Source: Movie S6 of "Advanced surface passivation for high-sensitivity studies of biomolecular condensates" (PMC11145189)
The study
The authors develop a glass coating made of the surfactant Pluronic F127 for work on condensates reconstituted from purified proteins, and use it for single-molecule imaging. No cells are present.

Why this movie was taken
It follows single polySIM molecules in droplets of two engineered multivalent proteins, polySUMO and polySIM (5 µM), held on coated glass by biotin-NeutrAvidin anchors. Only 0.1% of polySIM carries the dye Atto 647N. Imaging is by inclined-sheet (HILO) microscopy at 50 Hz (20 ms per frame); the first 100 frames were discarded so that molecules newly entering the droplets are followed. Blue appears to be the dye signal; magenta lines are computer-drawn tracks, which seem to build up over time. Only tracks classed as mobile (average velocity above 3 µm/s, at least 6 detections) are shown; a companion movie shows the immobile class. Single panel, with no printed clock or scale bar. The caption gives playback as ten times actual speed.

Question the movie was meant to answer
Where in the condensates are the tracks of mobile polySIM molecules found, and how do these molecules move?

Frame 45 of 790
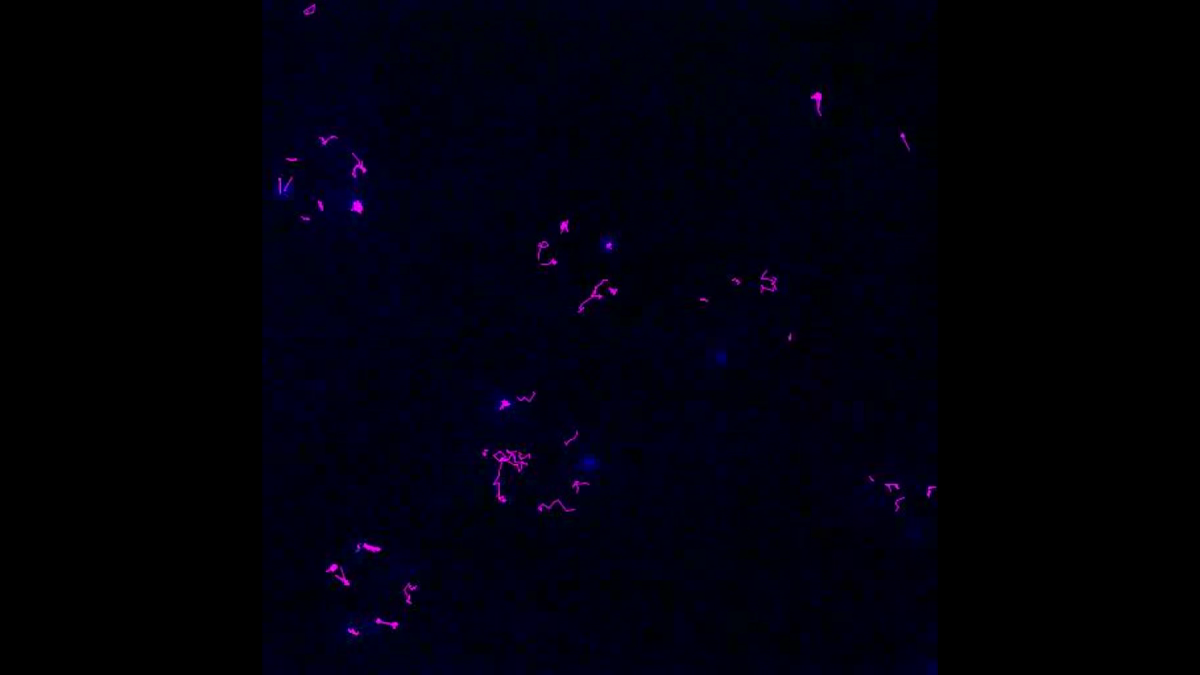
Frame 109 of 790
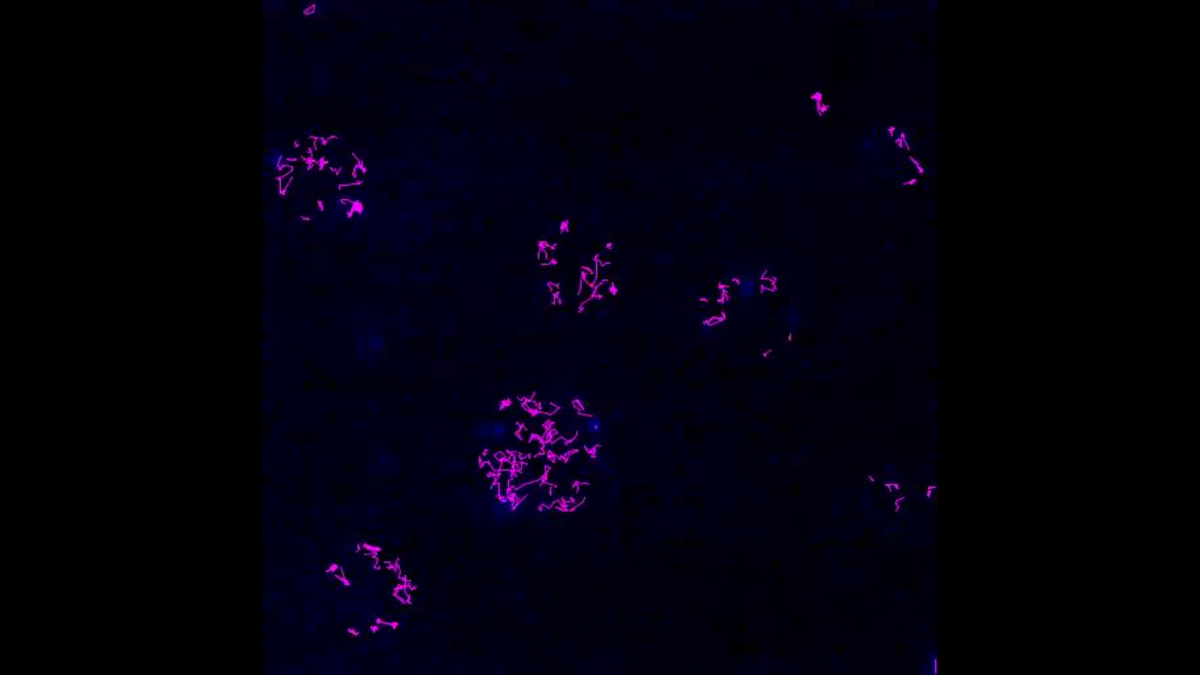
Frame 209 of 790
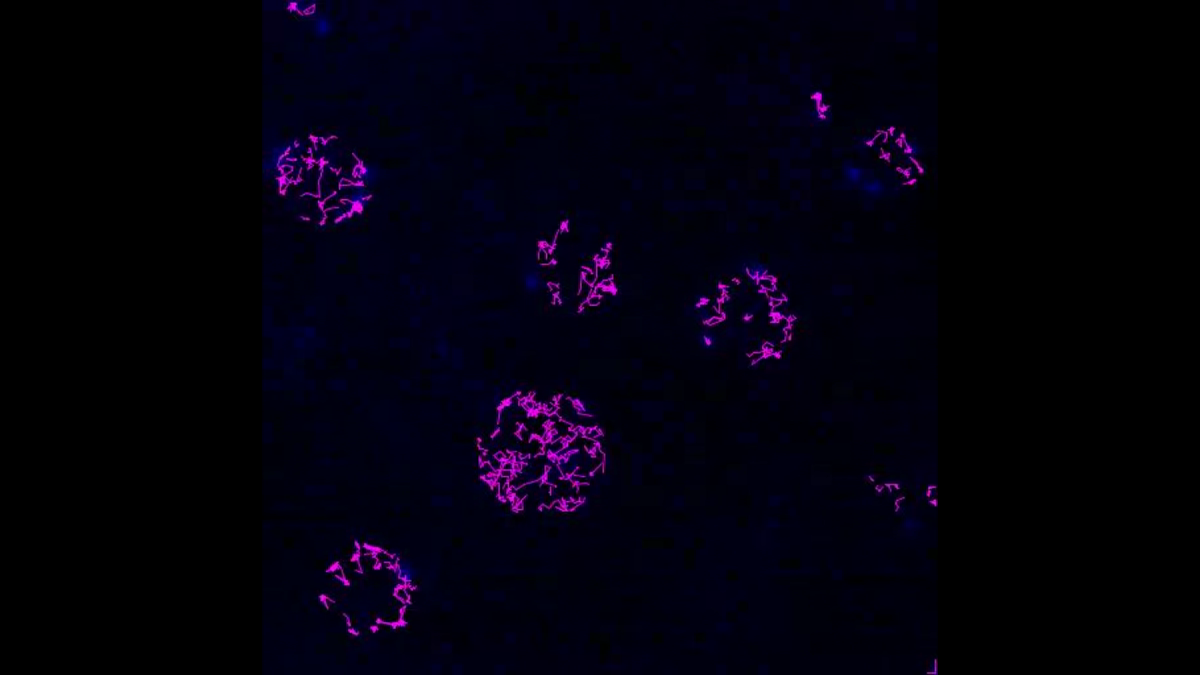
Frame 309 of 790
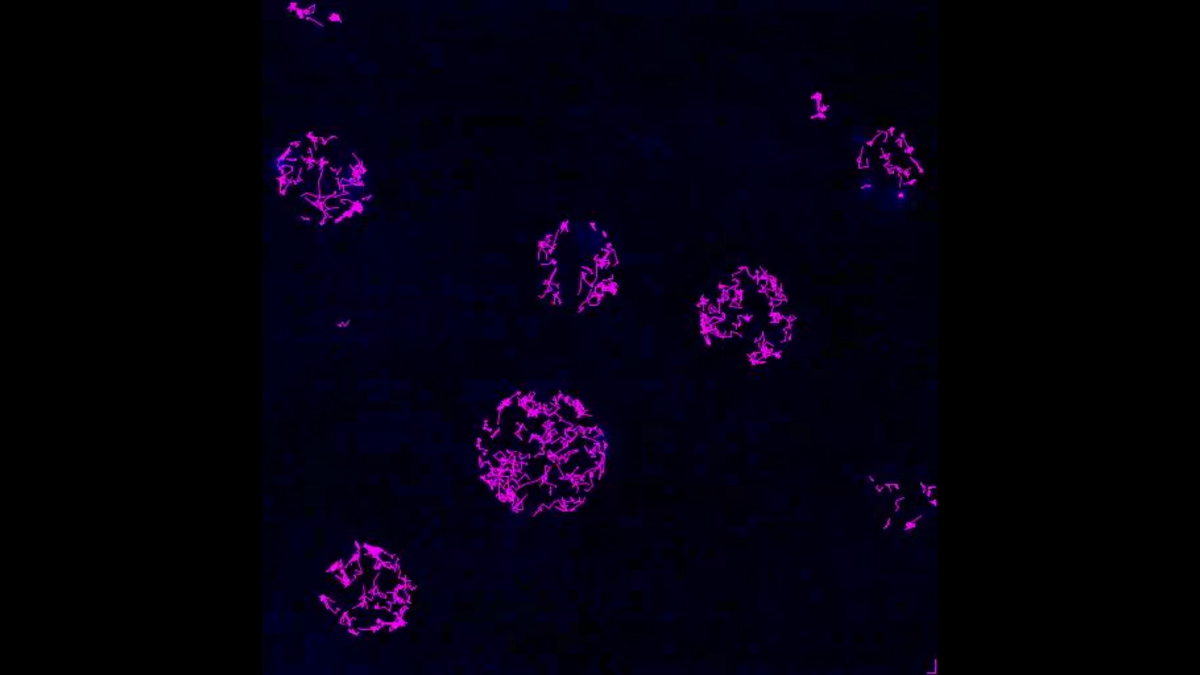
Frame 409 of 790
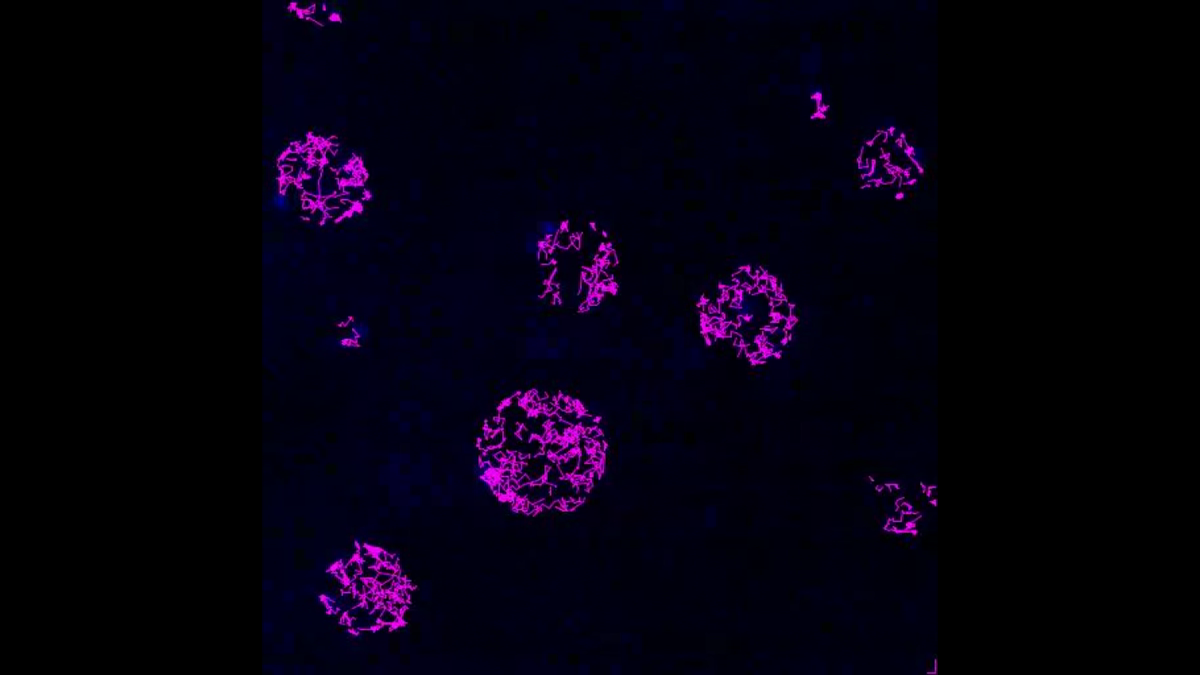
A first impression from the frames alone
Mobile polySIM covers the whole projected droplet while immobile polySIM marks the edge. By my notes, 53% of mobile tracked area lies in the inner half of the larger droplets by the end, against about 18% of the immobile coverage. An early mobile rim bias (to frame 45) fades as paths fill the centres. Established knowledge: multivalent chains leave slowly when many SIMs are bound at once, so a homogeneous fluid would not obviously hold chains preferentially at its edge. Inference: the interface or the glass contact line may bind polySIM more strongly, or arriving chains may bind and bleach there before moving inward. Projection of motion up or down the droplet side could also create part of this bias.

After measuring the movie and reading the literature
Stuck molecules line droplet edges; mobile ones spread
In all six whole droplets of one recording, single protein molecules entering a droplet were mostly stationary near its edge and more often mobile further in, a difference the source paper already reports and plots and whose cause this movie cannot settle.

No test available here can separate the two leading causes, and only one field was supplied, so nothing is repeated independently. What can be said is what is seen.

PolySIM chains entering polySUMO/polySIM droplets are mostly stuck near the edge and more often mobile further in. In all six whole droplets, more mobile than immobile track lies in the inner half: 49% against 15.5% of drawn area, close to the first reader's 53% and 18%. Area exaggerates long paths; by event count it is 39% of 457 against 16% of 507, stable over four detector settings. So mobile chains are themselves mildly edge-weighted, and the title's even coverage is partly a drawing effect. Mobile share is 24-35% within 250 nm of the edge and 55-73% inside, in 6 of 6 droplets; up to frame 109 one small droplet shows almost no difference.

New mobile tracks favour the rim early (6 of 37 inner, then 174 of 420). Correcting for already drawn area leaves this in the first window only (inner/outer 0.43, then 0.75-1.36). In that window mobile and immobile tracks do not differ (p=0.53).

The source paper already reports the main result: Fig. 5E and 5F plot it, and the text cites these movies. The reader's stronger edge binding is close to the authors' model of more sites at the edge; surface tension is also named.

I tested whether measurement alone could do this. Uniform filling, projection and thresholds cannot make the ring. Surface entry with uniform binding and escape of free chains can: one setting gave 0.15, 0.41, 34% and 71%, repeated in 3 of 3 runs. But it is 1 of 24 settings in that scan and 0 of 12 in an earlier one, judged by a window set after seeing the data, and bulk FRAP taking about 1000 s (Fig. 4F) sits badly with such fast unbinding and escape. Edge-binding shells matched in 0 of 18, one narrowly missing, from few settings. Droplets started at equilibrium with uniform binding showed no ring (0 of 3). The contact line is unlikely given near-spherical droplets (Fig. 4D).

So the pattern is real in this recording and already published. Its cause is open: edge binding about 40%, track loss about 35%. Nearest other work opened is PMC12047979, on nanodomains at FUS droplet surfaces. Equilibrating labelled chains before imaging, keeping short tracks, and adding depth would decide.

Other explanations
1) Surface entry, uniform binding, and loss of free chains near the edge before six detections: about 35%. For: one setting (D=1 um2/s, k_on 15/s, k_off 3/s, escape 0.4 per boundary hit) gave inner 0.15 immobile, 0.41 mobile, share 34% vs 71% and met the match window in 3 of 3 repeats. Against: by the same window only 1 of the 24 settings in a check and 0 of 12 uniform settings in a check match; the window was set after seeing the data; equilibrated uniform droplets lose the ring (immobile inner 0.51-0.53, 0 of 3); bulk FRAP recovers over about 1000 s (Fig. 4F), hard to square with k_off 3/s and frequent escape unless long-lived bound states dominate there. Physical parameters unmeasured.
2) Projection, confinement and speed threshold alone with uniform filling: about 5%. Against: slow tracks stay 0.44-0.52 inner wherever they exceed 10% of tracks, and 0.48-0.65 with half the chains immobile; measured 0.16. It does lower the edge mobile share when depth of field is large (20-41% vs 52-54%), so it may contribute.
3) Worse localisation at the centre: about 5%. Against: immobile drawn size 14-16 px at all radii, though already selected for low speed.
4) Glass contact line: about 5%. Against: contact angles are about 150-160 degrees and side views near-spherical (Fig. 4D), so the contact patch is smaller than the outline that the ring follows; no z data.
Remainder, about 10%: viscosity, conformation or other.

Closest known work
Nearest: PMC11145189 (source, opened), same movies and same result. PMC10888978 (preprint, opened by search words): same claim, stated more firmly. Left as new: only a simulation showing that uneven sites are not strictly required, and an early mobile rim bias in one short window.
PMC12047979 (opened at passages): tracking in tethered FUS droplets; nanodomains more likely at the surface with guest molecules and ageing; differs in material and ageing.
PMC10526803 (opened at passages): mRNA confined at granule boundaries in live cells; differs: RNA, no mobile/immobile comparison inside droplets.
PMC11424094 (opened at passages): theory of interface resistance, names SIM-SUMO; differs: bouncing, not retention.
PMC12262706 (opened at passages): tethering and diffusion measurement, cites the source; no edge result seen.
PMC9748015 (not opened; listing only): simulated interfaces with expanded conformations.

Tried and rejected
Drawn area as the only measure (over-weights long paths). Overdrawing as the cause of the early bias. Uniform filling with projection and thresholds as whole cause. Net inward drift within mobile tracks: 11 of 57 outer-start tracks end inside, 10 of 38 inner-start end outside, mean change 0.004 R. Uniform binding with reflecting surface: contrast too weak. Equilibrated uniform droplet: no ring, 0 of 3. My first report put the uniform-binding explanation at 50%; lowered after checks.

